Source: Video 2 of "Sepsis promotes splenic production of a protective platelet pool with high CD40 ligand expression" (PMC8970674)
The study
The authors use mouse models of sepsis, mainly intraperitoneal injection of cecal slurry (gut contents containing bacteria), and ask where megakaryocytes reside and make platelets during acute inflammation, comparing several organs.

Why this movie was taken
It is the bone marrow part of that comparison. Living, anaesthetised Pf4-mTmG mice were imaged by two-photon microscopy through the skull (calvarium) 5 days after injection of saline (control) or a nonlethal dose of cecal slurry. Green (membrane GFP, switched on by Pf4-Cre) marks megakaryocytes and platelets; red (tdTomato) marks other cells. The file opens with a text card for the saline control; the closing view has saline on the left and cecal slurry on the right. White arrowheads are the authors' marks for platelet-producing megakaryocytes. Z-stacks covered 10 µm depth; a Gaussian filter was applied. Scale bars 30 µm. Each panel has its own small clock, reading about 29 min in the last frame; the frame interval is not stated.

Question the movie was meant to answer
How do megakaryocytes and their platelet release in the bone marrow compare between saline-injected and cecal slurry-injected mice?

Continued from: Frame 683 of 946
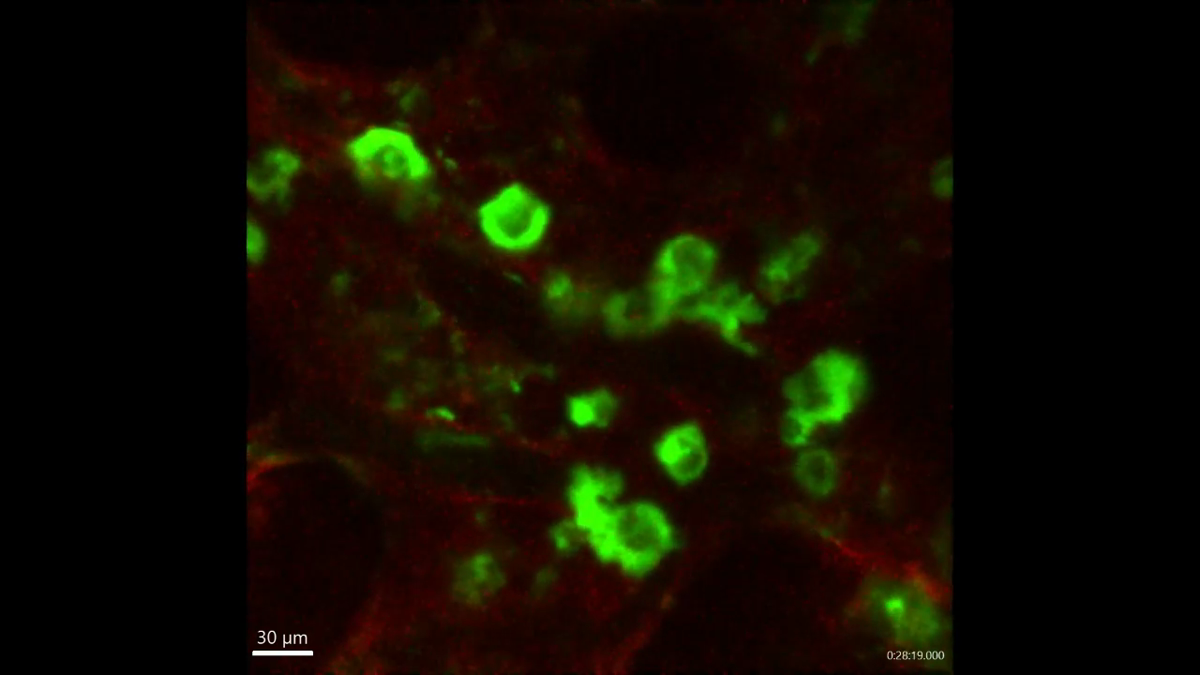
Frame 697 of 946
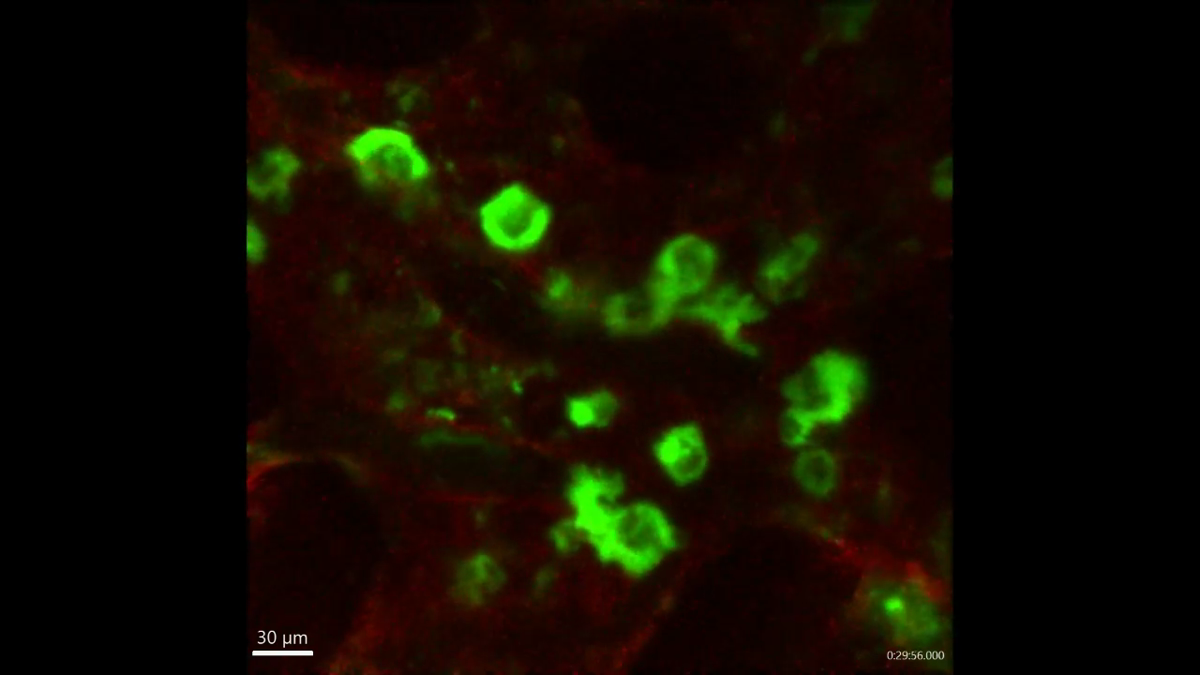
The septic marrow's megakaryocyte bodies barely change over these last 97 seconds, but the GFP-positive rod in the second corridor keeps lengthening, from about 40 to about 46 µm. Its base stays at the spot by the vessel border while the free end advances, now fainter and slightly bowed. A fragment lodged in the vessel should not lengthen like this, so a proplatelet being fed or drawn out along the wall fits better; slow entry into the imaged depth could still add to it. The parent body remains unidentified, though the short bright sliver on the tissue side could belong to it.

The proplatelet beside the first corridor keeps its length and its attachment to the lobed parent cell, so it is probably pausing between bouts of extension. A faint, short spindle lies along the wall where the earlier piece passed. No break from a parent cell is seen before the recording ends at nearly 30 minutes.

The other megakaryocytes, including the lobed cell of the lower pair, hold their form. As in the saline animal, most cells are quiet and only a few show likely platelet production, so these two fields give no clear sign of a marrow-wide surge at day 5.

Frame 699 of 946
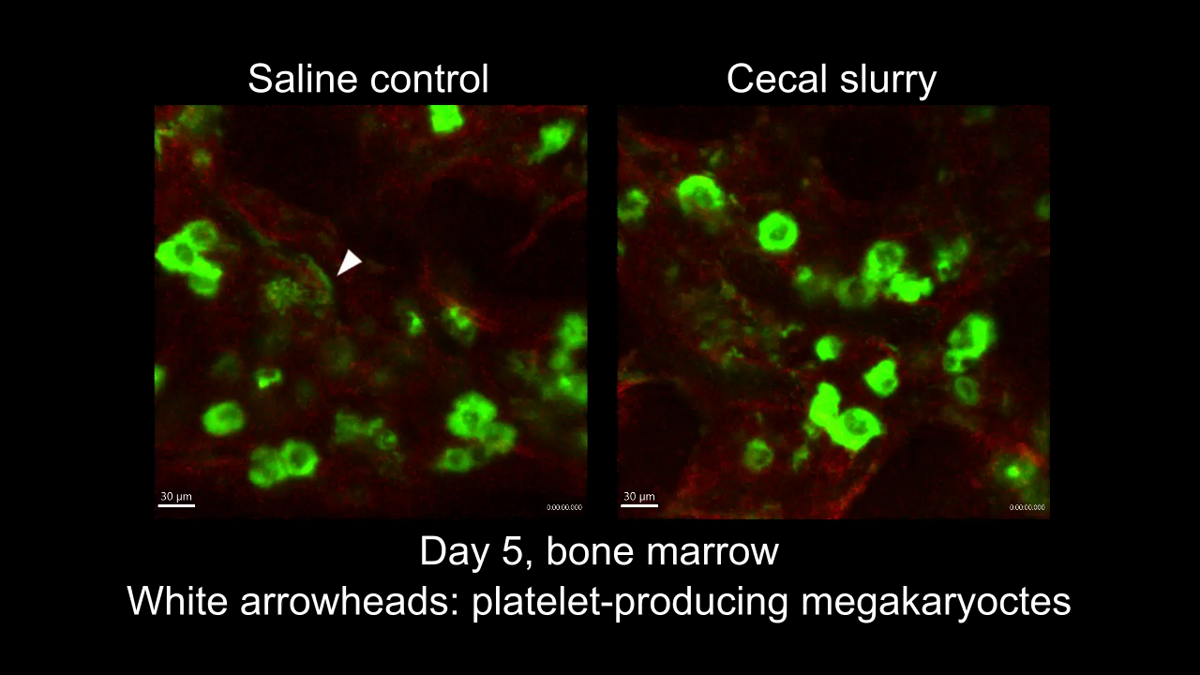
Both marrows are back at clock zero and shown side by side, so the differences from the last frame are a replay, not retraction of proplatelets. At this shared starting point the two animals look alike: each field holds roughly a dozen or more megakaryocytes, mostly compact with GFP-rich cytoplasm around a dark nucleus.

The authors' arrowhead picks out the mottled saline megakaryocyte with the curved GFP-positive band along its vessel-facing side. They therefore read the band as platelet production, which favours a proplatelet over the flattened neighbour I left open, although release into blood still has to be judged from the band's later fading.

No septic cell is marked yet. The megakaryocyte beside the likely sinusoid is still a compact, knobbly body here, and the lower pair is smooth-edged, whereas by 30 minutes the first had a hooked process and the second was ragged. That contrast supports slow remodelling in a few septic cells, against a largely unchanged population.

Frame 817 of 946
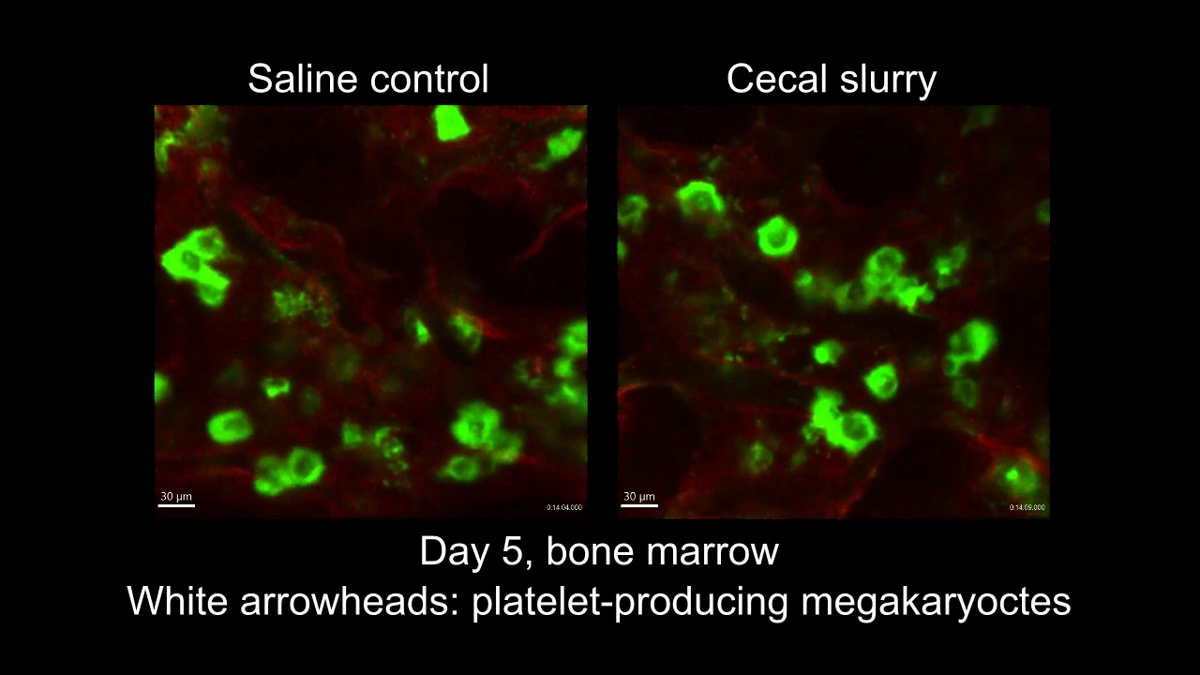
The saline megakaryocyte the authors marked probably loses its band to the sinusoid over these 14 minutes, the closest thing to platelet release in either animal. Side by side, the replay makes the order clearer: the GFP-positive band starts curved around the vessel-facing side of the mottled cell, straightens along the tdTomato-lined border by 6-9 minutes, then thins beginning at the curved end. By 14 minutes only a faint strand remains farther along the border, and the arrowhead is gone. Blood drag pulling a proplatelet straight and carrying it off would fit. Yet the mottled body barely shrinks, no detached piece is seen travelling, and nearby tdTomato membranes sharpen meanwhile, so a depth shift could still hide the band.

In the septic marrow, the cell beside the likely sinusoid again turns ragged with a short tail, and the lower pair roughens, but neither is marked. The authors thus credit no septic cell with platelet production so far, suggesting marrow output is not visibly raised.

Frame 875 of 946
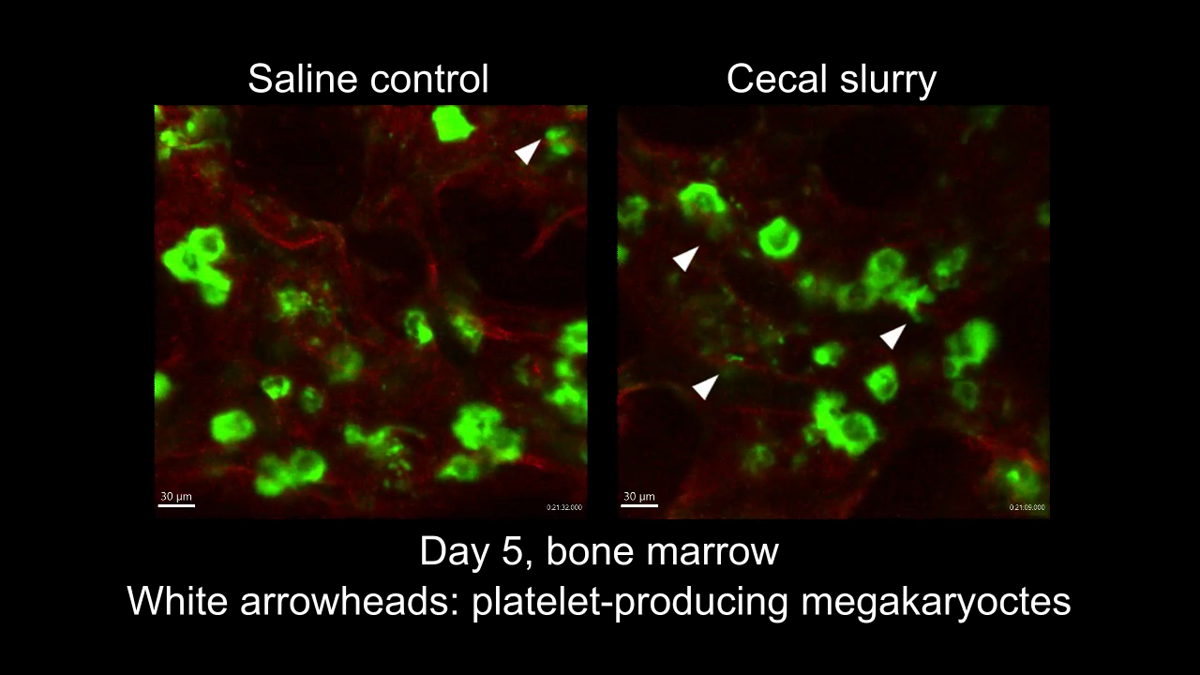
Several septic megakaryocytes are now probably putting out platelet-forming material, so my earlier inference from the lack of septic arrowheads was premature: the authors mark three septic sites by 21 minutes, against one in the saline marrow. The first is marked just as a small GFP-positive piece appears, at about 18 minutes, at the vessel edge below a ringed megakaryocyte. The piece brightens and edges along the wall while the cell and its faint skirt keep their form. The mark suggests the authors link it to this cell, although no connection is resolved. The second is the ragged cell beside the likely sinusoid, whose stub thickens and points into the corridor. The third lies at a blurred GFP-positive spot just inside a tdTomato-lined border, beside a short sliver; it has changed little so far, and no parent body is clear.

In the saline marrow, the marked tapered cell loses its tail and its upper lobe swings to the other side, parting from the body by 21.5 minutes. Slow drift can explain the lost tail, but hardly a lobe changing sides, so budding deserves weight although no piece enters blood. Most megakaryocytes in both animals stay quiet, and a few marks in one field each cannot establish a difference.

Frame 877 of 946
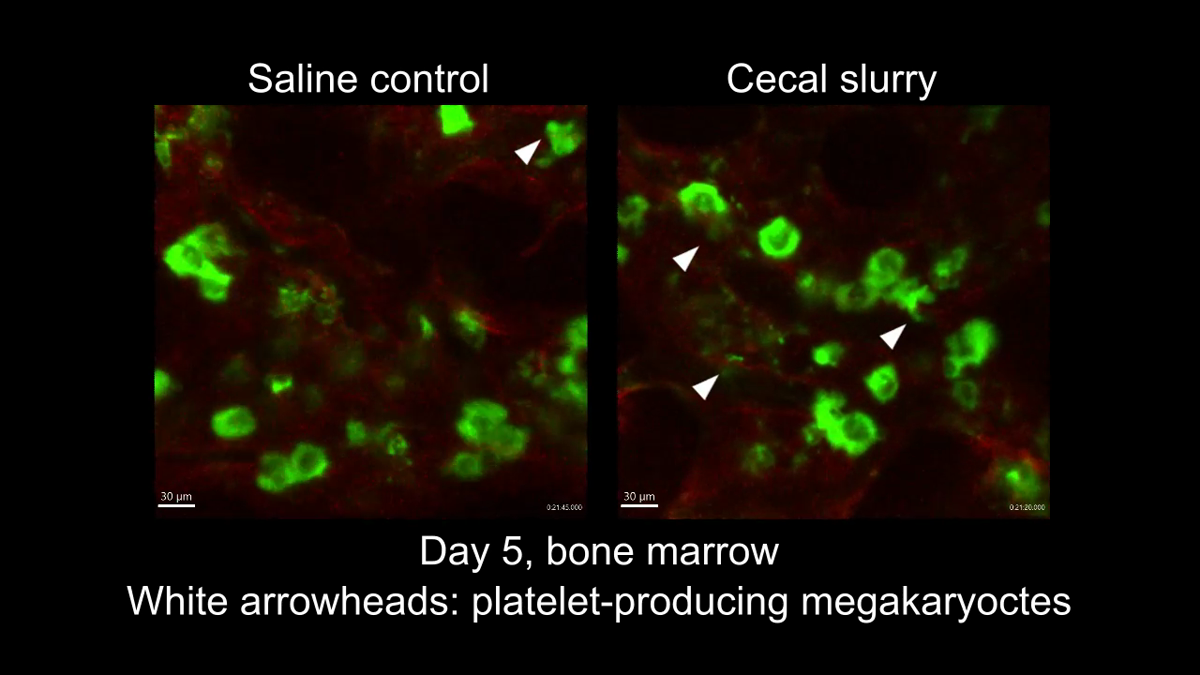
The megakaryocytes themselves probably did nothing new in these 11-13 seconds; this is the replay of the saline marrow's sudden depth shift. Saline cells across the field change outline at once and tdTomato strands fade, while every septic megakaryocyte, including those at the marked sites, keeps its form. That stillness is what proplatelet growth over minutes predicts.

The marked saline megakaryocyte regains a broad body about 25 µm across and its rounded tail below. Most of its cytoplasm was therefore still present just outside the imaged slab, so its shortening was not shedding. The upper lobe beside the arrowhead is different: it remains on the side it had swung to and now joins the body broadly. A lobe that stays displaced at both levels is probably a real bud, as the authors' mark implies.

The fragmenting saline cell again loses its curved process from view, and it carries no mark here. The septic field has no such jump, although it too drifts and dims slowly, so its fast changes are easier to trust than its slow ones. Saline output could be missed or misread, so counting marks would compare the animals poorly.

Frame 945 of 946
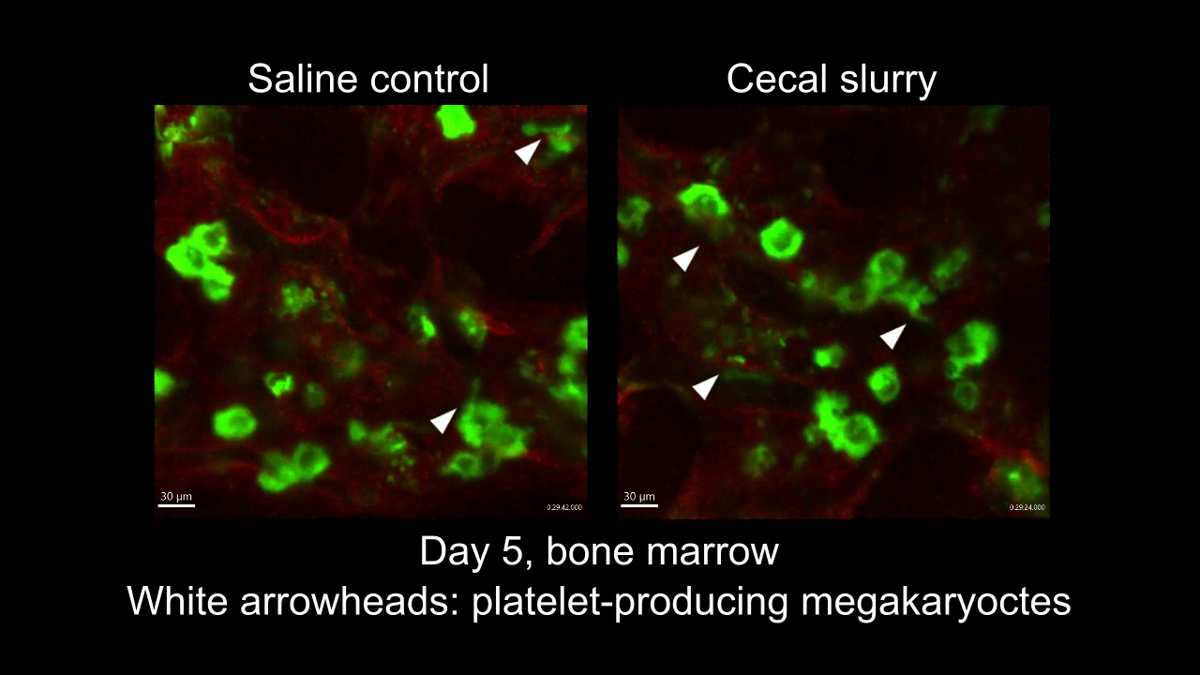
Megakaryocytes in both marrows are probably extending proplatelets over these last eight minutes, at similarly few sites. In the saline animal, the newly marked cell in the right-hand cluster raises a point of about 5 µm by 24 minutes that becomes a thin process of about 17 µm, while the marked tailed cell pushes its swollen lobe about 20 µm outward on a thin shaft. Drift continues, but the cluster showed no such process at similar levels before the jump, so growth is the better reading.

In the septic animal, the spindle that appeared below the first marked cell slides on along the sinusoid wall and leaves view by about 25 minutes, the nearest thing to released material in either animal, though its break from a parent is unseen and it could be a crawling labelled cell. The ragged cell lengthens its hooked process. At the third mark, a blurred spot draws out into a rod over 40 µm long with a fixed base, so the authors probably count it as a proplatelet.

Across the recordings the authors mark three sites in each animal, so the earlier three-to-one contrast was only a moment's snapshot. These fields show no clear marrow surge at day 5. Extra platelets, if made, could come from other organs, but one field per condition leaves that untested here.

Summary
Megakaryocytes mature in the marrow and release platelets by sending proplatelets or larger pieces of cytoplasm into sinusoids. In both animals most GFP-positive megakaryocytes stayed rounded and stationary for about 30 minutes, and only a few remodelled. Brief GFP-positive flecks in the dark corridors suggest these are perfused vessels carrying platelets.

In the saline marrow, a band beside a mottled cell straightened along a tdTomato-lined border by 6-9 minutes and had largely faded by 14 minutes, possibly a released proplatelet. Slow drift and a sudden jump at about 21.5-21.75 minutes, which returned the view to the level of about 12 minutes, explain many other changes, including a cell's apparent fragmentation. Two processes then grew: a swollen lobe moved about 20 µm outward, and a thin process reached about 17 µm by 29.7 minutes.

In the septic marrow, a megakaryocyte beside a sinusoid put out a faint tail by 14 minutes, shortened it by 18-20, then grew a thicker hooked process of about 14 µm. A GFP-positive spindle appeared below another marked megakaryocyte at about 18 minutes and slid about 45 µm along the vessel wall by 24.4 minutes. A spot in a second corridor drew out into a rod of about 46 µm by 30 minutes. No piece was seen breaking from its parent cell in either animal.

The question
Megakaryocyte activity looked similar in the two marrows: each field held a dozen or more, mostly quiet, and the authors marked three platelet-producing sites in each animal. I therefore see no clear rise or loss of marrow output five days after cecal slurry.

The movie answers only partly. It shows similar forms and similarly few active cells, but not platelet numbers, release rates or variation between mice. Depth drift in both fields and the saline jump weaken the comparison. Frames 699 and 945 show the starting and final comparison, frames 565-697 the clearest septic events, frames 277-345 the saline growth, and frames 275-277 the depth shift. Whether other organs make more platelets is not tested here, though the authors' companion spleen recording marks more sites after slurry (four) than after saline (one), again in single fields.

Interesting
1. The septic spindle moved at roughly 7 µm per minute with a pause, far slower than free flow. It could be a proplatelet fragment dragged along the wall, the tip of a dim proplatelet, or a crawling leukocyte, since Pf4-Cre also labels other blood lineages (PMC3531453). I am sure it moved, but not of its identity. A platelet marker such as CD41 or GPIb, a nuclear dye and a label for flowing blood would separate these.

2. The septic rod grew from a spot that was there from the start, its base fixed while the free end advanced about 4 µm per minute. A tethered proplatelet is likelier than a lodged fragment, though slow entry into the imaged depth could contribute. A vessel label and a deeper stack would show whether it joins a parent across the wall, and laser-cutting its base would test tethering.

3. One saline megakaryocyte lay among pieces about 3-5 µm across that came and went with imaging depth, yet the authors did not mark it. It could be a cell that had already broken up, or death with debris uptake. My confidence is low. Live caspase and membrane-integrity probes, a macrophage label and full-depth stacks would distinguish them.

